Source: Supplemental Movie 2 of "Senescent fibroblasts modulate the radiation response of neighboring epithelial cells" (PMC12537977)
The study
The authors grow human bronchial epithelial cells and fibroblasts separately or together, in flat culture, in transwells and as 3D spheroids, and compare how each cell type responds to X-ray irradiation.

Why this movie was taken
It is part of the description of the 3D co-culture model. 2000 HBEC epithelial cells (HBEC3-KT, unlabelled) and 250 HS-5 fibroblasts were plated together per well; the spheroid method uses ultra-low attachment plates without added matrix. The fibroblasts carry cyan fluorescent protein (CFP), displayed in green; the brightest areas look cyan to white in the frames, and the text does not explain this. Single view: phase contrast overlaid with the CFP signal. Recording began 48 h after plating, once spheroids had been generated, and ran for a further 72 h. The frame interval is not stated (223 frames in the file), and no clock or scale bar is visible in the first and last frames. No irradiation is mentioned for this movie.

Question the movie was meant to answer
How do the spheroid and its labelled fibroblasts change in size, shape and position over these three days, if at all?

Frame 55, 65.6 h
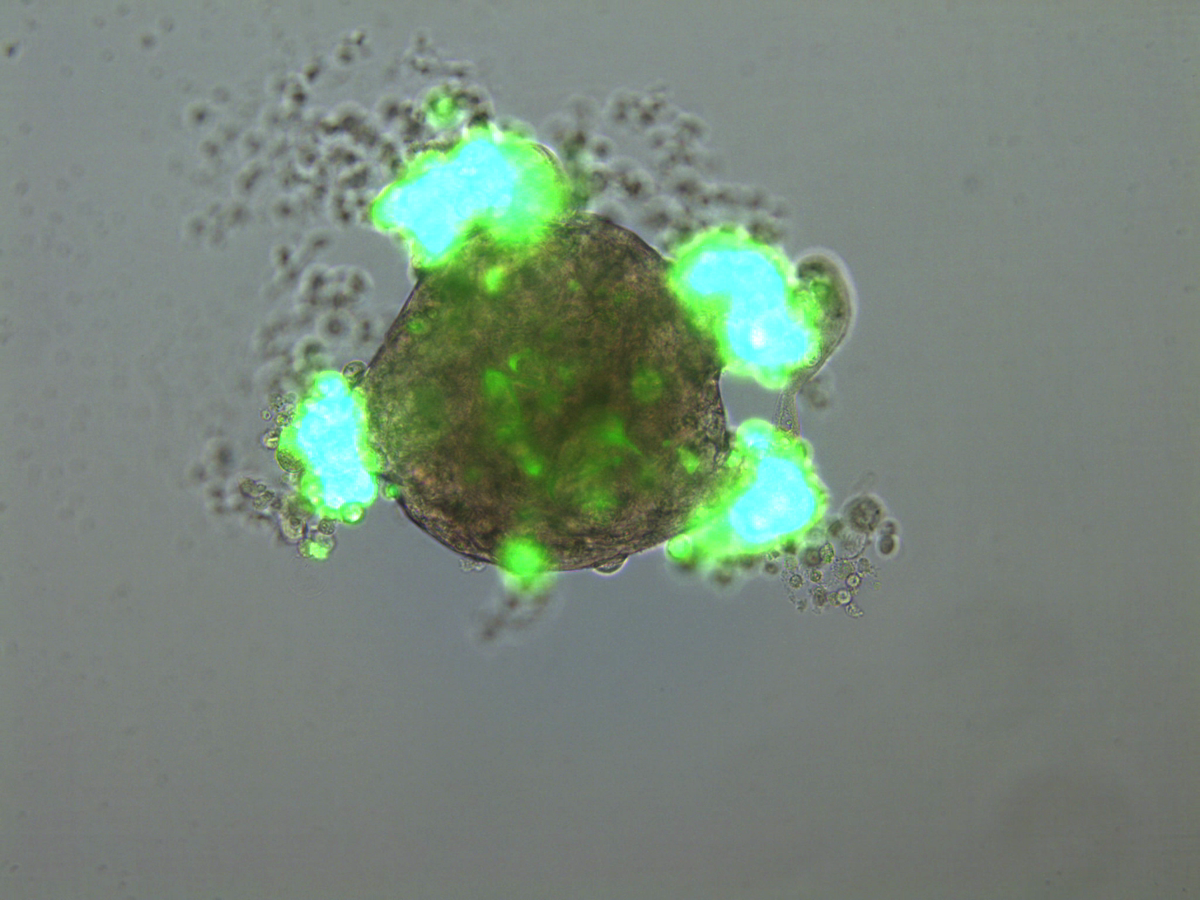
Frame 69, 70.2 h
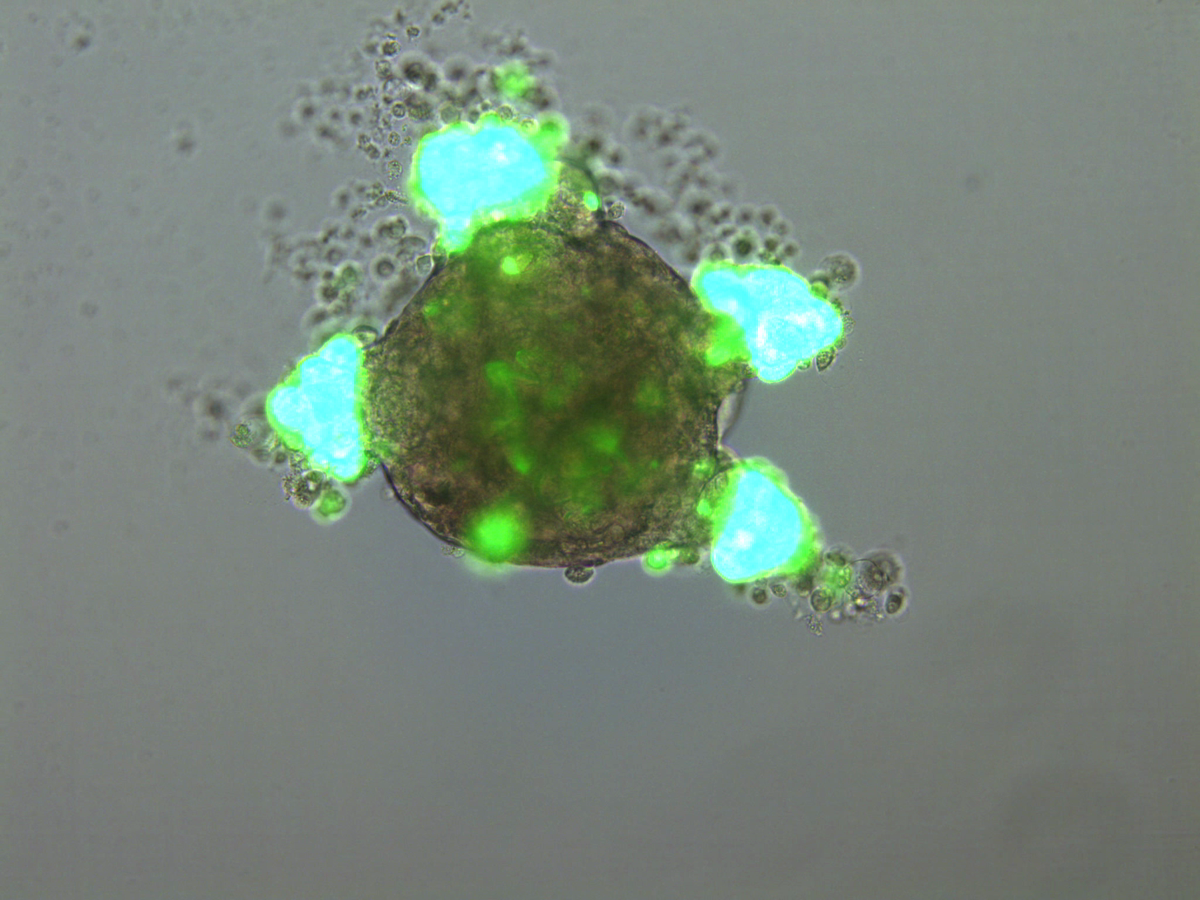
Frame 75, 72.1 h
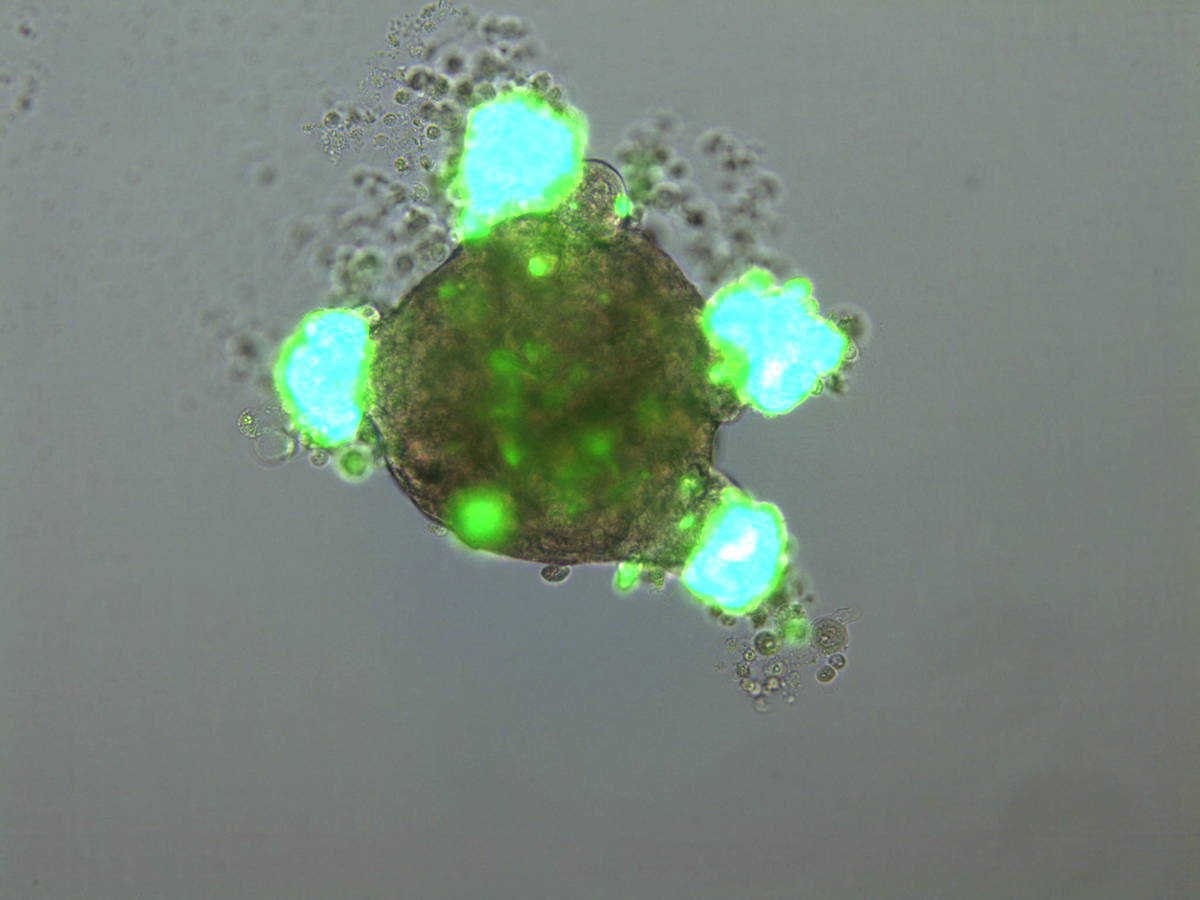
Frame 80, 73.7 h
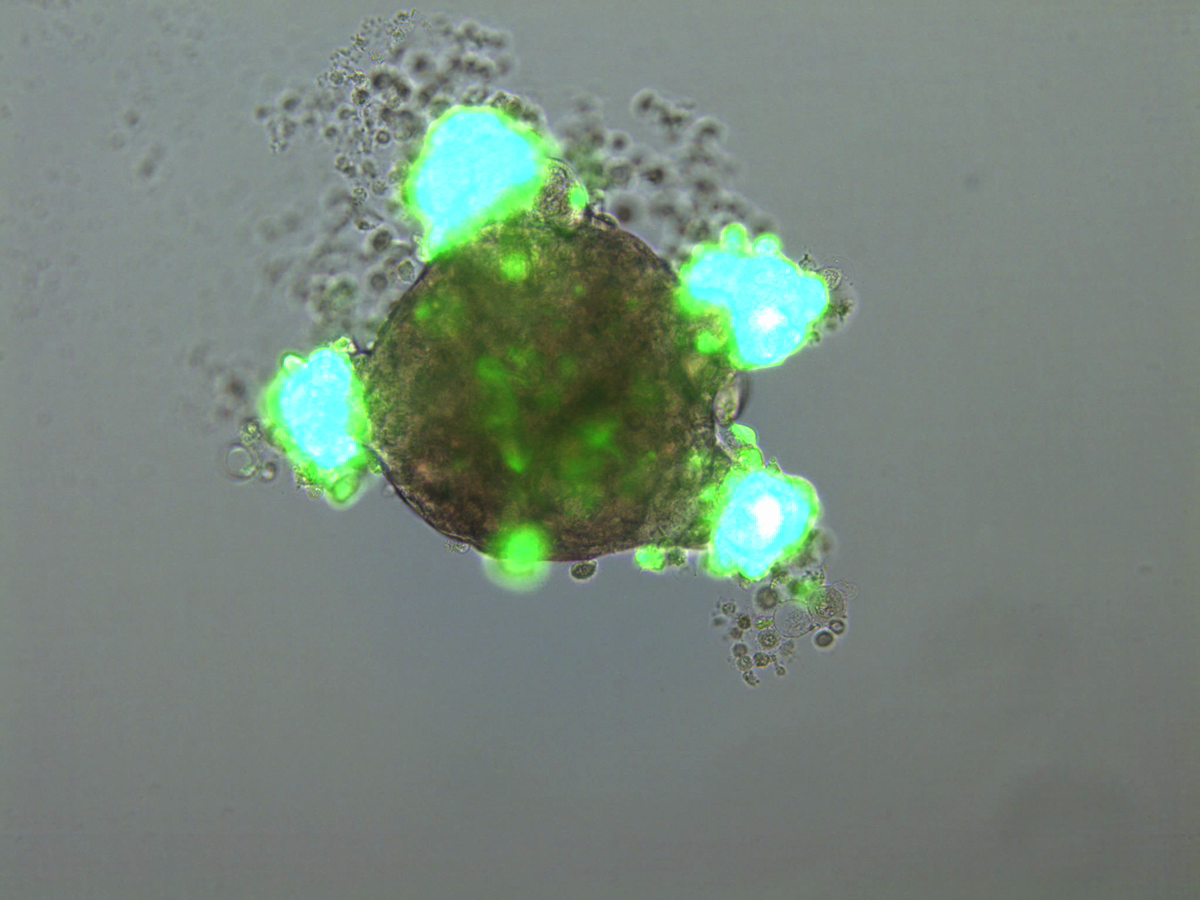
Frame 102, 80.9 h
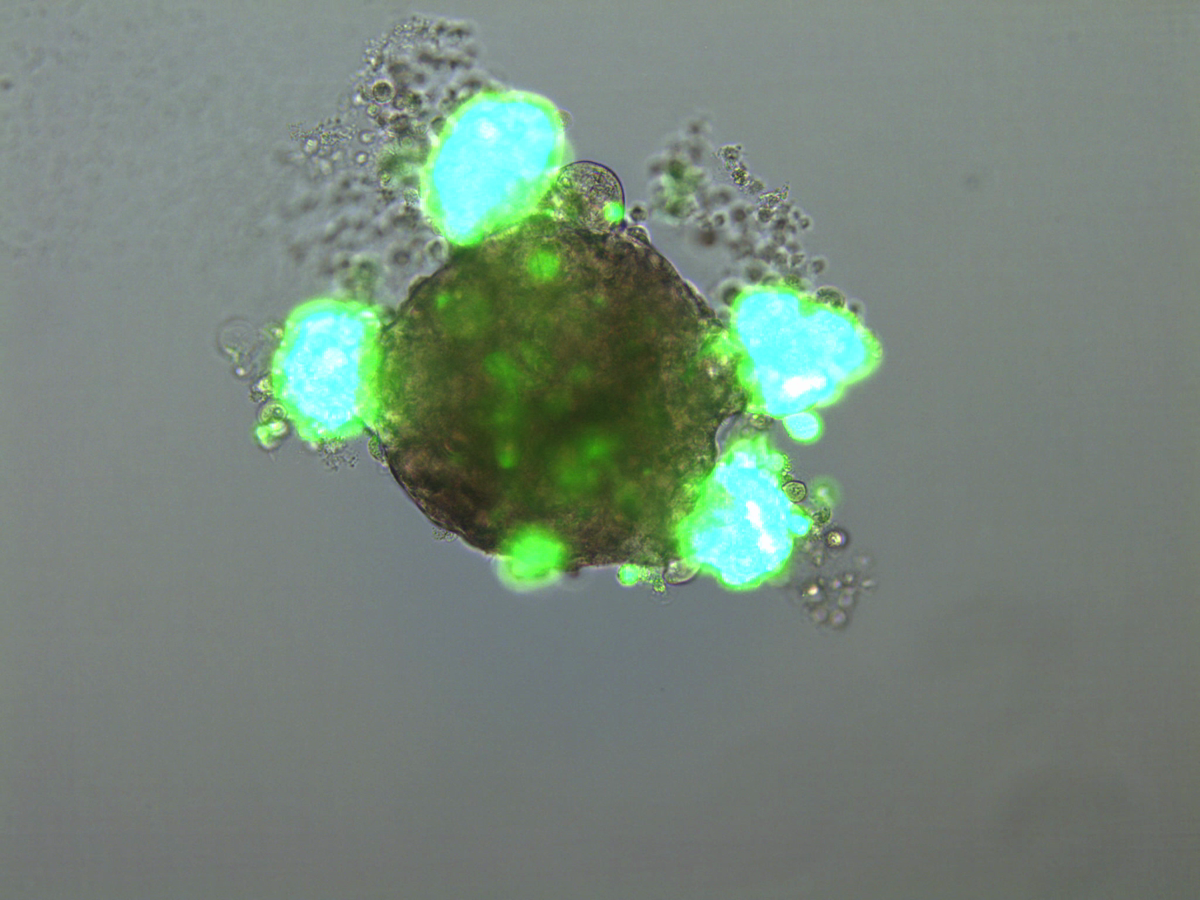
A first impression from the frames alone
Fibroblast clumps keep enlarging on an epithelial core that does not grow. Seen: the clump opposite the gap about doubles its projected area from 65.6 to 120.0 h without fusing with another large clump, and total clump area rises about 45%, while core radius falls about 4%. Inference: fibroblasts proliferate at the rim while epithelial growth is balanced by loss or has stalled, so the ratio of cell types drifts during the culture. That matters for a model meant to compare how the two cell types respond to X-rays. Recruitment of small cells, flattening, CFP build-up and saturation or bloom are alternatives.

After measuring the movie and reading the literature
Fibroblast clumps enlarge while epithelial core keeps its width
In one filmed ball of mixed lung cells, clumps of labelled fibroblasts got clearly bigger over two days while the epithelial core kept about the same width, which the source paper already says and largely measures.

What cannot be tested comes first. The movie shows one spheroid in one projection, with a clipped fluorescence overlay. It contains no countable nuclei or divisions, so it can show that clumps enlarge but not why.

The enlargement is real. HS-5 fibroblasts sit as clumps on a dark epithelial ball. Both large clumps that never fuse with another after 65.6 h grow, 2 of 2. The left one gains x1.97 by CFP. Outlined by hand in the red channel, which is nearly pure phase contrast, it gains x1.63 (three frames at each end, 8,888 to 14,516 px). 'Doubling' is therefore partly glow and attached cells. The top clump gains x1.79 by CFP and x1.58 in phase. The right pair fuses and gains only about x1.16 in phase. Together, single-frame phase outlines give x1.47, in line with the first reader's 45%. Growth is not smooth: both non-fusing clumps lose 14-21% of outline at frame 80 while reshaping.

The core's radius changes by -2%, within its own scatter of 173-182 px. It darkens strongly, though (blue 0.31 to 0.17 of background), so constant width does not mean constant cell number. In Movie 1, one younger spheroid, CFP area also rises and the core does not shrink.

Proliferation of the fibroblasts is the likeliest cause, at about 75%, and rests mainly on the paper's other data. Co-cultures seeded with 11% fibroblasts end at 62.6% CFP-positive cells without irradiation. Control sections show nucleus-dense fibroblast clumps against a nucleus-sparse epithelial body (Fig. S7). WI-38 fibroblasts enlarge co-cultures too (Fig. S8). Some evidence points the other way. At day 11, MKI67, TOP2A and CDK1 are low in the two fibroblast clusters and high in several epithelial clusters (Fig. 4D, S11), although Fig. 5D classifies control fibroblasts as G2/M and S. Fibroblasts are also only about a third of the sequenced cells. Recruitment of loose cells is not excluded. Whether epithelial growth stalls or is offset by loss is untested here.

This is not new. The authors cite this very movie for 'an increased proliferation potential of the FIB compared to HBEC', and Fig. 3A, B and D show the end state. Only the time course and the core darkening are left. Ratio drift in mixed spheroids is known elsewhere, in the opposite direction, for prostate cancer cells with CAFs (PMC5037737).

Verdict: observation confirmed in one spheroid, with a smaller gain in phase than in CFP; interpretation partly supported; already in the source paper.

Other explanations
1. Bloom, saturation or more CFP per cell as sole cause: about 5%. For: CFP gain x1.97 vs phase x1.63 in the left clump; clipping. Against: phase outlines still grow.
2. Recruitment of small CFP-positive cells, or of fibroblasts leaving the core: about 12% as main cause, not excluded. For: small cells sit on the left clump's rim early and late. Against: no large fusion of left or top clump after frame 55; green in the core falls 88 to 76-82 mid-movie, then rises to 107, so no lasting depletion, but this is confounded by halo.
3. Reshaping or flattening: about 5%. For: 14-21% dips at frame 80. Against: green outlines become more compact (solidity left 0.90 to 0.93, top 0.88 to 0.97).
4. Cell swelling or matrix: about 3%, not tested.

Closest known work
Nearest: PMC12537977 (source, opened): same movie, same conclusion, endpoint composition; what is left is only the time course and the core darkening.
PMC5037737 (opened): labelled CAFs with prostate cancer cells in scaffold-free spheroids; same kind of ratio drift, opposite direction (CAFs from 50% seeded to under 10% at day 8).
PMC11246882 (opened in passages): ultra-low-attachment heterospheroids with cancer lines; fibroblasts surround SW480 cells or SW480 cells sit as satellites (wording ambiguous); fibroblasts Ki67-positive in HT-29 spheroids.
PMC9076321 (opened in passages): proliferative SV80 fibroblasts, but in the centre of the spheroid.
PMC8826751 (opened in passages): LNCaP-fibroblast spheroids in Matrigel; no composition time course in the passages read.
PMC8268757 (opened): no match for spheroids.

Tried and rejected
Blue-channel outlines as size: saturation-dependent, overstate growth. Single-frame phase ratio x1.82 for the left clump: replaced by three frames at each end, x1.63. Sphere-equivalent volumes: dropped, shape not isotropic. Automatic core in Movie 1: failed, replaced by a noisy fit. Frames 1-20: green background and overlapping clumps. Division counting: impossible in clipped multilayers. Cited spheroid protocol (ref. 30): not found.

